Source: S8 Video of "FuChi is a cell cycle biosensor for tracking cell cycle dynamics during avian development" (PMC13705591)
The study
The authors made a transgenic chicken line, FuChi, whose cells carry a fluorescent cell cycle reporter, and used it to follow the cell cycle in cultured cells, fixed tissues and live embryos. The reporter has mCherry-hCDT1 (present in G2, M and G1), mVenus-hGMNN (present in S, G2 and M) and H1.0-mCerulean (nuclei at all phases).

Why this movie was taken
It belongs to the whole-embryo light sheet imaging of early development, starting soon after incubation begins. A FuChi embryo, isolated on filter paper, is seen in epiblast surface view at 10x; light sheet scans were made at 488 nm (mVenus) and 562 nm (mCherry) excitation. The movie is one greyscale panel of bright nuclei; which channel is shown is not stated. Two yellow squares (330 x 330 µm) mark one embryonic and one extraembryonic region chosen for analysis; the one nearer the edge is presumably extraembryonic. The squares are moved using tissue velocity calculated by particle image velocimetry. Frames are 10 min apart, with a printed clock from 0 to 770 min. Scale bar 500 µm.

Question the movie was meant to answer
Where do the two selected regions go as the embryo develops, and how does the nuclear signal in and around them change over time?

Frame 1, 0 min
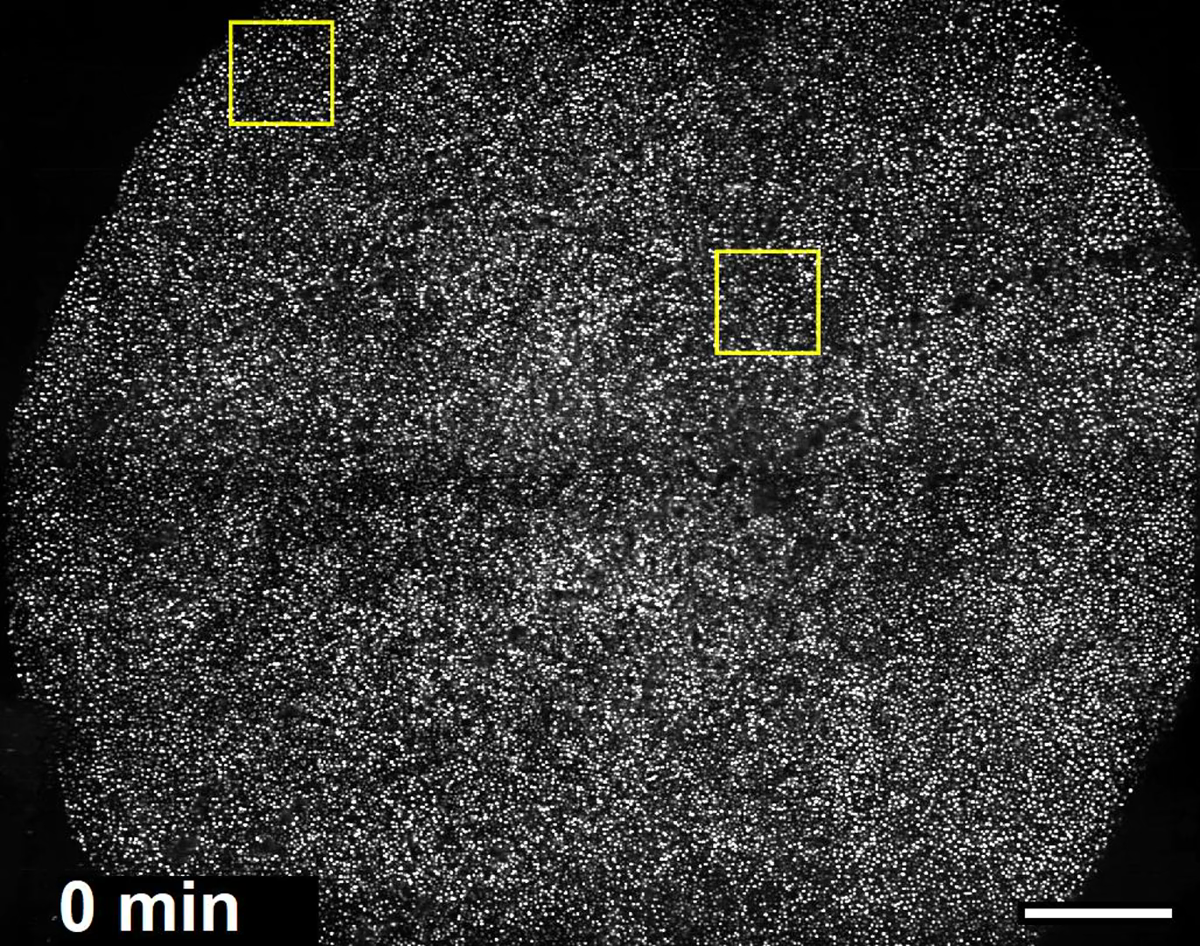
The epiblast is the epithelial sheet on the surface of the early chick blastoderm. Its central area pellucida will form the embryo, and the surrounding area opaca becomes extraembryonic tissue that spreads over the yolk. In other work on chick embryos, edge cells crawl outward on the vitelline membrane [PMC9490332], while epiblast cells sweep in two counter-rotating flows toward the posterior midline, where the primitive streak forms [PMC7511600]. Cells divide throughout, so carrying each square with the tissue flow keeps it on roughly the same population.

The reporter reads the cycle through regulated proteolysis: CRL4-Cdt2 destroys the hCDT1 probe in S phase, and APC/C destroys the hGMNN probe from late mitosis through G1. The study's close-ups of these same two squares show nuclei detected with either reporter, so the grey picture probably combines both and brightness alone does not give phase. At 0 min the close-ups mark many nuclei with mVenus alone and almost none with mCherry alone, so few cells seem to be in G1. Their captions call the margin square embryonic and the inner one extraembryonic; position suggests the reverse, and I name the squares by position.

The epiblast is a broad, continuous sheet with no recognisable streak, consistent with a pre-streak stage. Bright and dim nuclei intermingle in both squares. Nuclei look larger and better separated near one margin, probably reflecting flatter, more stretched cells there.

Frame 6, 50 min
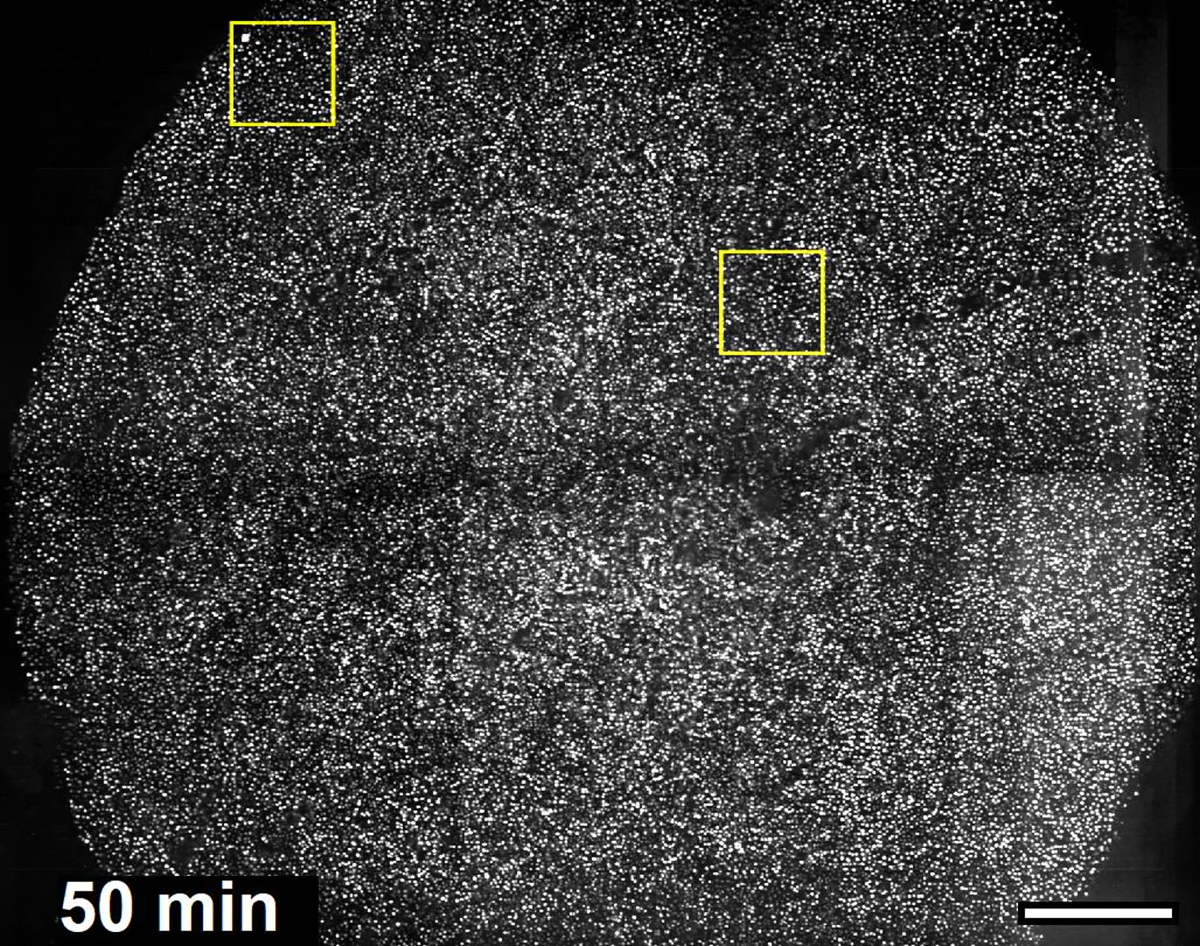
The epiblast is being carried slowly as one piece, with neither flow toward a streak nor outward spreading yet evident. Tissue across the whole field shifts about 15 µm in the same direction in 50 min, and local departures from that shift are only about 4 µm. The velocity-tracked embryonic square moves about 10-15 µm with it, roughly 0.2-0.3 µm/min, and the extraembryonic square about 4 µm. The margin beside the extraembryonic square sits slightly further in, while the opposite margin sits slightly further out, so the sheet is not contracting; the whole embryo is probably settling after mounting, and edge cells show no net advance on the vitelline membrane.

Bright and dim nuclei remain intermixed in and around both squares, giving no sign of an abrupt cell cycle shift. The straight-edged brightening near one margin at 50 min also lifts the empty background, so it is an illumination change, not reporter accumulation. One oversized bright body appears in the extraembryonic square by 20 min and persists; it may be a dying cell or debris, and says little about that population's cycling.

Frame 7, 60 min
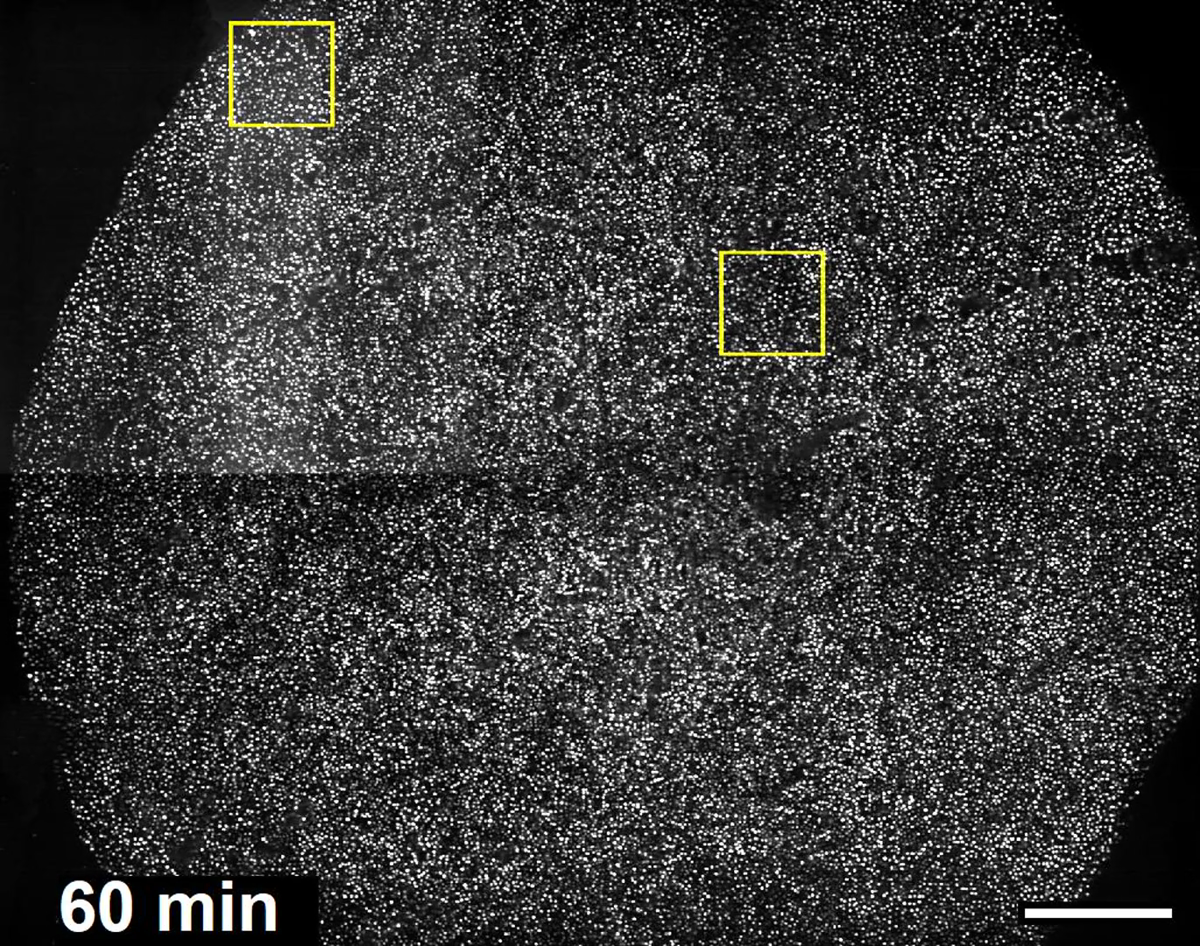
The epiblast remains almost stationary over these 10 min, with no streak and no coordinated flow. Both tracked populations hold position to within a few micrometres, and the nearby margin neither advances nor retracts measurably, so any traction by edge cells on the vitelline membrane is not yet producing net spreading.

Nuclei in the extraembryonic square look brighter, but this does not show cells entering a new cycle phase together: the gain fills a straight-edged imaging tile, raises the haze between nuclei, and stops abruptly across continuous tissue. The earlier bright patch near the opposite margin has meanwhile faded, supporting its reading as illumination. Within the affected tile, bright and dim nuclei still intermingle, as they do in the embryonic square.

The oversized bright body is still in the extraembryonic square, smaller and less conspicuous against the raised haze. It may be a dying cell or debris riding on the sheet.

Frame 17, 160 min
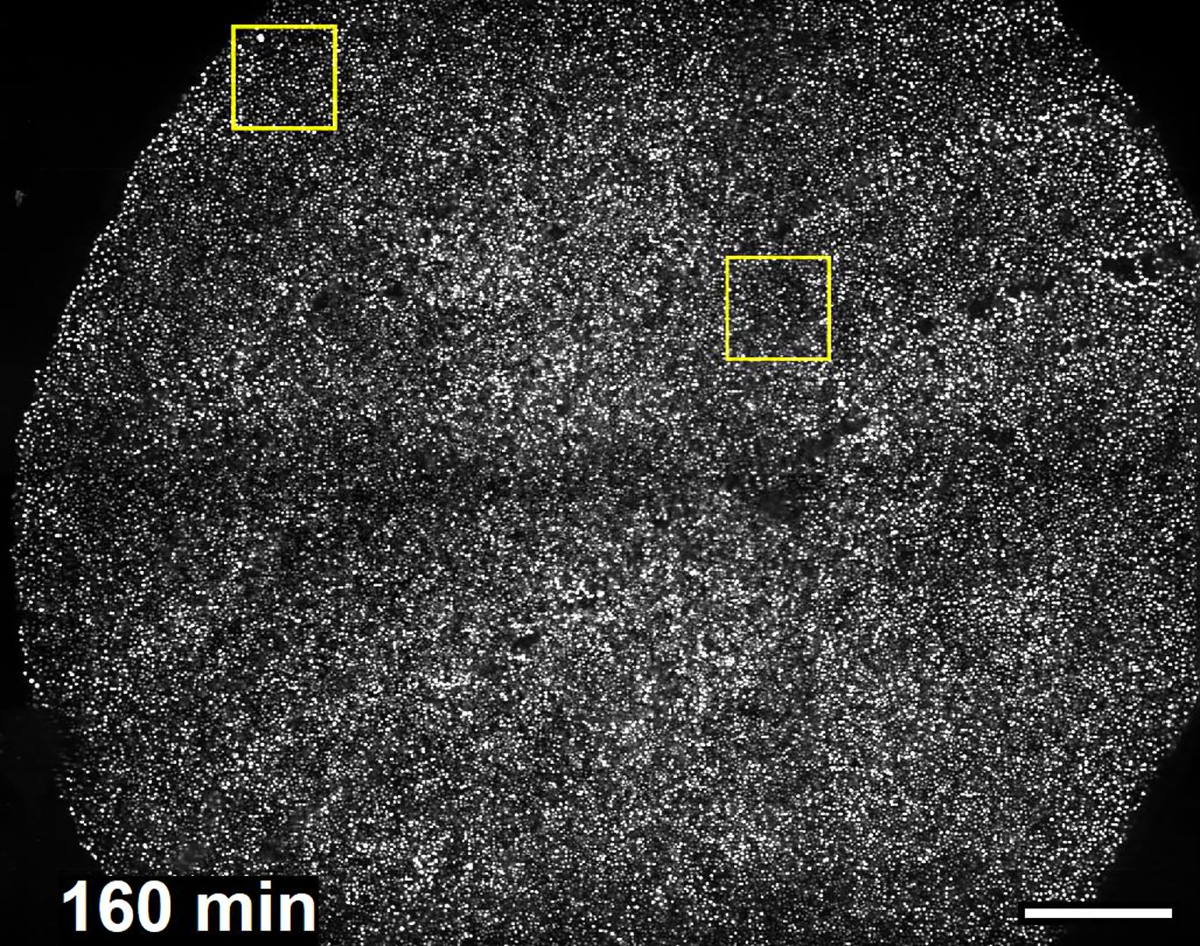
The epiblast is still drifting slowly as a whole, and neither a streak nor paired vortices are visible. Over 100 min nearly all tissue shifts about 25 µm in one direction, with local departures of only about 5 µm. The embryonic population moved about 25-30 µm, still near 0.3 µm/min, and the extraembryonic population about 14 µm. For the extraembryonic cells this happens to point inward from their nearby margin, but the opposite margin moves outward at the same time, so the shared motion is mostly whole-embryo drift and not sheet contraction. The squares separate by less than 1%, so there is little stretching between them, and edge cells near the extraembryonic square are not yet producing net spreading.

With the illumination patch gone, large bright nuclei stand out along the margins against dimmer tissue inside. Edge cells may be flatter, more layered or differ in cycle phase, and brightness alone does not separate these. Bright and dim nuclei remain mixed in both squares. Near the margin beyond the embryonic square a nucleus-poor gap has sharpened, probably a local thinning or tear.

The oversized body persists in the extraembryonic square.

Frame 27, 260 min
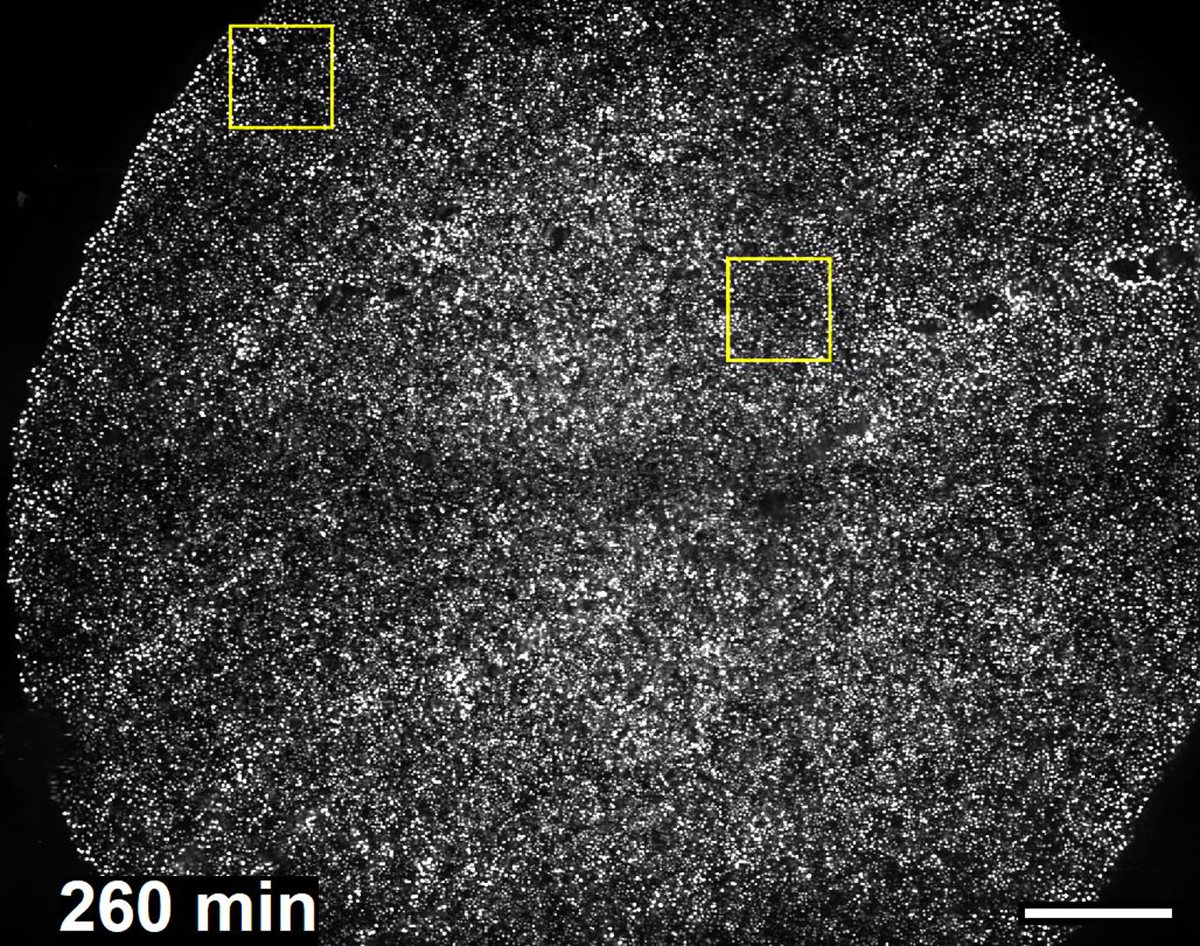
The epiblast's earlier shared drift has largely ended, and the extraembryonic tissue now begins to move outward. The embryonic population is almost stationary, shifting only about 5 µm in 100 min. The extraembryonic population holds until late in the interval, then moves roughly 10 µm toward its nearby margin, which has itself advanced slightly. Opposite margins creep outward in different directions, so this is the start of spreading more than drift. Edge cells have probably gained enough traction on the vitelline membrane to start pulling the sheet outward, though the step is small. No streak or paired vortices are visible.

Bright and dim nuclei remain mixed in both squares, so neighbours still differ in phase. The study's close-ups of these squares nevertheless show the populations shifting: nuclei marked with mCherry alone, nearly absent at 0 min, are now common and outnumber mVenus-only nuclei in the inner square, so many more cells appear to be in G1. Small clusters of bright nuclei stand out within the sheet and beside some nucleus-poor gaps; these could be locally crowded cells, neighbours sharing a phase or dying cells. The gap near the margin beyond the embryonic square remains open, showing no clear healing or rapid tearing. The darker transverse band was already present and may reflect depth or illumination.

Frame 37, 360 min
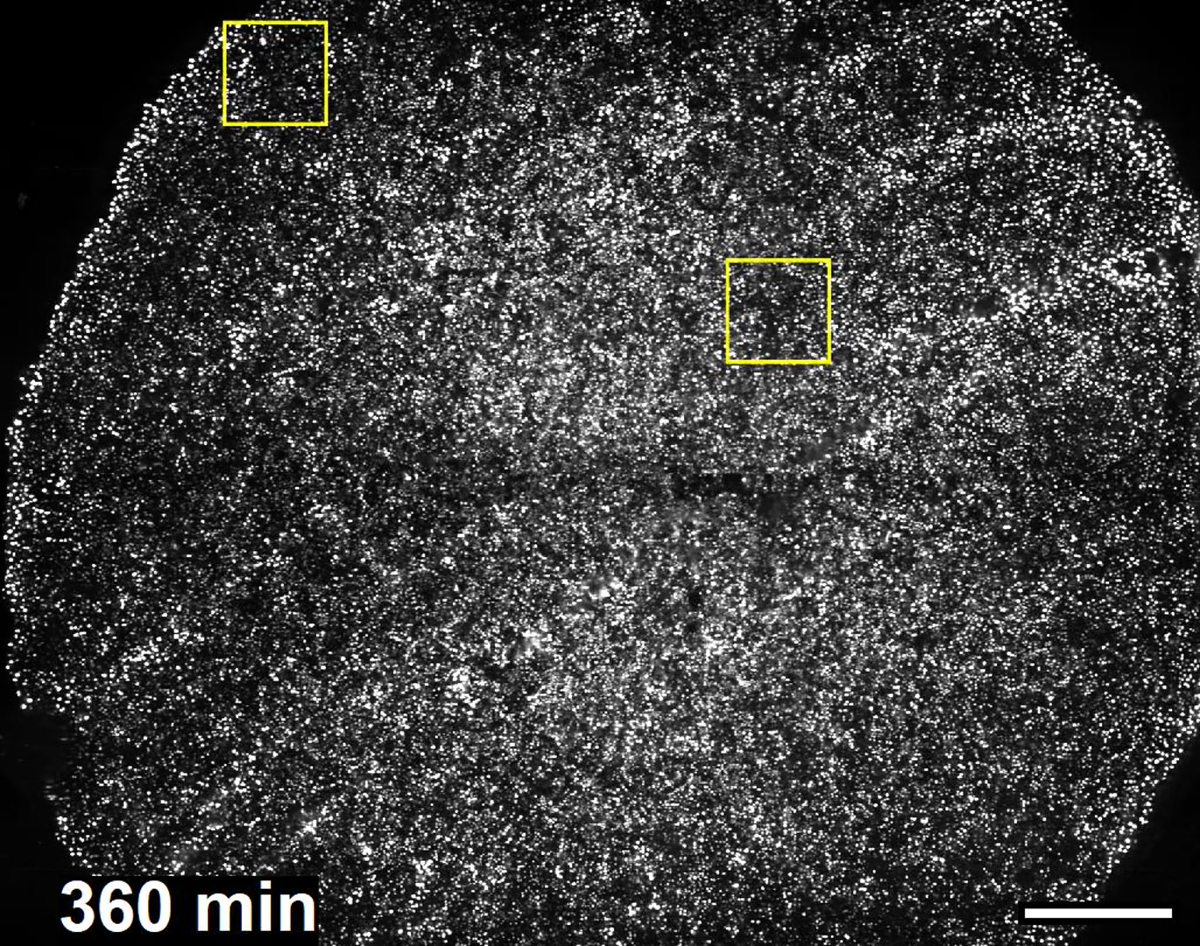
The blastoderm has begun a sustained outward expansion, while tissue across its centre starts a slow convergence. The extraembryonic population moved about 20-25 µm toward its nearby margin, and that margin advanced by a similar distance. Other visible margins also move outward, which favours spreading over drift and supports traction by edge cells on the vitelline membrane. The embryonic population moved only about 5 µm, so the two separated by roughly 1.4%, the first clear stretching between them.

In the middle of the sheet cells creep by about 10-30 µm toward the side of the embryonic square's nearest margin and pile into nearly still tissue, so the central area contracts by about 2% per hour. This may be the first sign of flow toward a future streak, but no streak or paired vortices are visible.

The nucleus-poor gaps near the margin beyond the embryonic square narrow, with bright nuclei crowding around them; neighbouring cells are probably closing in, so these defects do not look like tears widening under tension. Bright and dim nuclei remain mixed in both squares. New straight-edged dark slots along the central band may be a stitching seam or local gaps, and do not show a streak.

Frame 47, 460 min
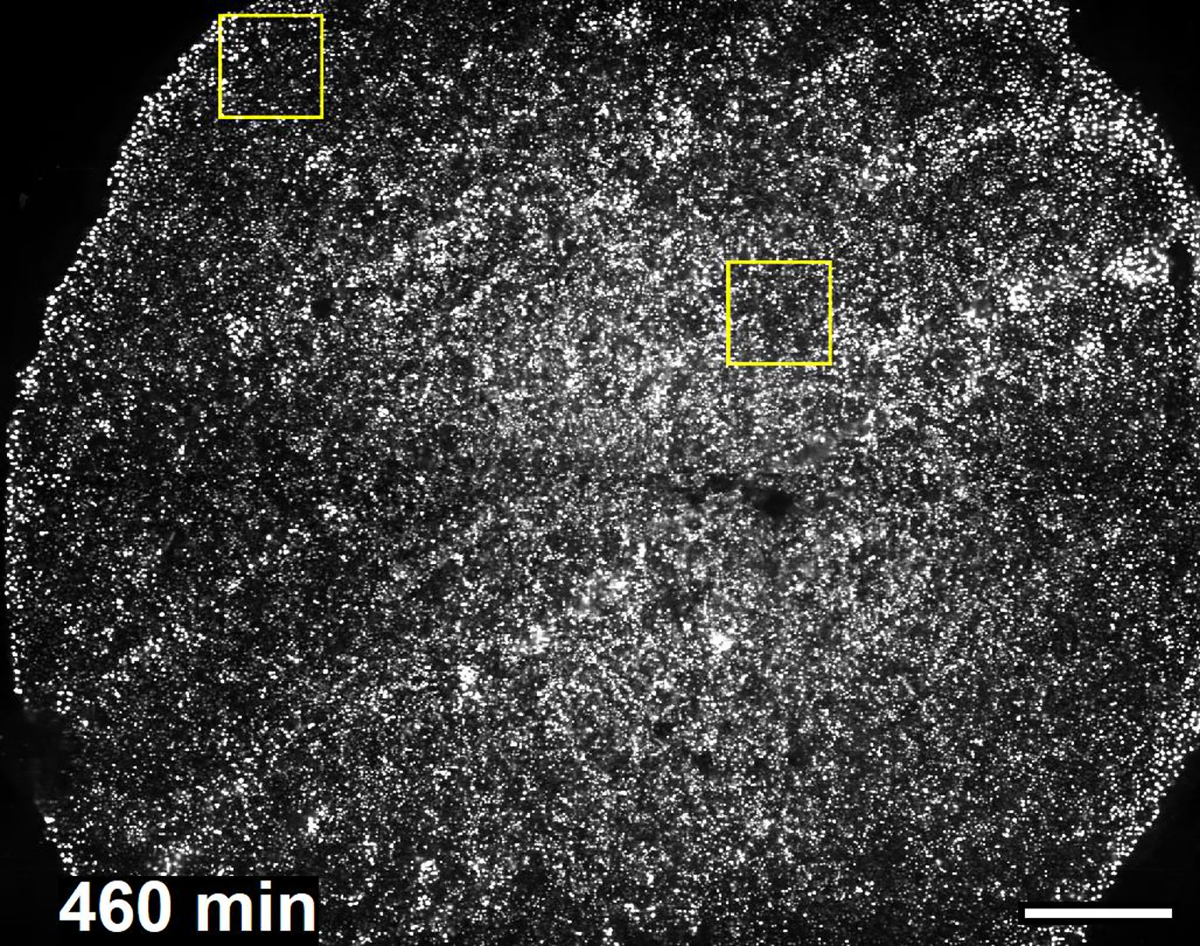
The blastoderm's rim keeps spreading while its centre converges, so outer and inner tissue now move differently. The extraembryonic population moves about 25 µm toward its nearby margin, which advances with it, and the embryonic population shifts only about 5 µm, so the two separate by another 1.5% or so. Edge traction on the vitelline membrane remains the likely driver of the spreading.

The main change is in the central epiblast. Cells on the side away from the embryonic square's nearest margin stream toward that margin at about 0.2 µm/min, and cells on the other side turn back to meet them, so they converge on a site about 0.9 mm from the embryonic square. The central area contracts by about 4% per hour. In other chick embryos cells gather like this at the posterior midline before the streak forms [PMC7511600], so this site probably marks the posterior end. No paired vortices or streak are yet recognisable.

Several nucleus-poor gaps fill in, leaving compact clusters of bright nuclei at or beside their sites. Neighbouring cells probably converged there, as in wound closure. One dark spot near the centre persists and deepens, perhaps a local depression or opening; slots beside it vanished and partly returned.

Bright and dim nuclei still intermix in both squares.

